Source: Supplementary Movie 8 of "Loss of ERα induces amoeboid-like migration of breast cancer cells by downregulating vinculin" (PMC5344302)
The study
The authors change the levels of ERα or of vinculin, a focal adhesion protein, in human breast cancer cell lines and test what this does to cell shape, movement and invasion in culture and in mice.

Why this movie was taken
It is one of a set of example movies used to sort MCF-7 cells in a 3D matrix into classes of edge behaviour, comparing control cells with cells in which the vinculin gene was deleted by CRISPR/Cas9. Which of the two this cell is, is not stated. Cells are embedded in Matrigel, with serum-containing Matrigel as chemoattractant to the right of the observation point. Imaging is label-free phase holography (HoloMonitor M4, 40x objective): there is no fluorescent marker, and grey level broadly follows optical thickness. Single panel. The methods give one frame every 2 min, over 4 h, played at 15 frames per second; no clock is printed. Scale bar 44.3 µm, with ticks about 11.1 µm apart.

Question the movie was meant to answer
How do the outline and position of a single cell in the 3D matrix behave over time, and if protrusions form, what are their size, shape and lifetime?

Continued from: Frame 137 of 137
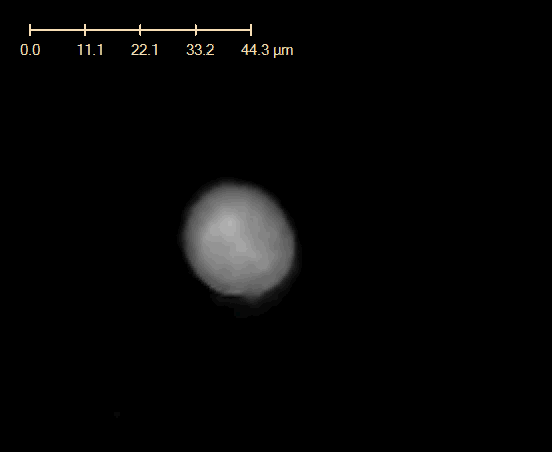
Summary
Cell movement through Matrigel requires protrusions that grip the matrix and contraction that pulls the body along. This MCF-7 cell protruded and contracted repeatedly but showed no stable front. From the start it pushed out lobes, points and cones, probably by local actin growth or by blebbing, and withdrew most within minutes, probably through actomyosin tension. It alternated between roughly round, about 22-23 µm across, and elongated, up to 29 µm. Its edge quietened only in the last half hour or so, when it became a smooth oval.

Its outline jumped about 7 µm toward the serum between frames 1 and 2. From frame 2 onward its centre moved about 10 µm across the serum direction and only about 2 µm toward it. This drift was gradual and back-and-forth: near frame 52 the cell was again within about 2 µm of its starting level across the cue, and the final level was reached only near frames 86-90. Swings toward the serum (frames 52-54 and 73) were not kept. In Supplementary Movie 6, an almost unchanging cell and its neighbour moved together by about 8 µm across the serum direction over the first hour, the same way as this cell. The net displacement here therefore cannot be credited to migration. Candidate holds appeared near frames 99-111, but none became a front. Times assume 2 min per frame.

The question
The movie answers this for the outline better than for position. The outline changes continually: after 2 min its finer shape correlates with itself at only about 0.35, against 0.92 for the stable cell of Supplementary Movie 6. Protrusions appear at many sites: blunt lobes (frame 2), a slender process (frame 24), a thin lobe and corners (frame 43), a cone toward serum (frame 59), a thin upper protrusion (frame 77), and small points on a rounded body (frame 115). Most are 2-5 µm long; the longest, about 7-9 µm, is the slender process at frame 24. Most last 2-6 min; a few sites persist or recur for 8-16 min (frames 82-111). In about a third of frames the largest protrusion stands more than 2 µm beyond the smooth body, but in none of the last 17. The 2-min sampling and projected view cannot firmly separate blebs from pseudopods, or one lasting protrusion from repeated ones. Vinculin status cannot be inferred.

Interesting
1. The cell's contents repeatedly gather into a thick region and spread out again within minutes (frames 43-44, 116-117). This could be pulsed cortical contraction, or rotation of the cell or nucleus. The change is clear; the cause is uncertain. Imaging a nuclear dye with a myosin reporter, with and without blebbistatin, would separate these.

2. The lower, serum-side spike kept its tip nearly fixed while the flank drew in (frames 100-102), and an upper site lasted about 16 min (frames 103-111). These may be weak integrin holds that fail before maturing. Confidence is low to moderate. Labelled paxillin and actin, matrix-embedded beads for traction, and integrin-blocking antibody could test it.

3. Edge activity and displacement are uncoupled. Many of the larger 2-min steps move all margins together with no leading protrusion and are partly reversed soon after (frames 72-74, 125-127), and the slow drift has the same direction as in the near-static sister movie. Settling or jitter of the gel or stage is the simplest reading; a small true migration cannot be excluded, because the only neighbour here is cut off at the field's edge and visible only early. Fiducial beads, whole neighbouring cells and a no-gradient control would test this.

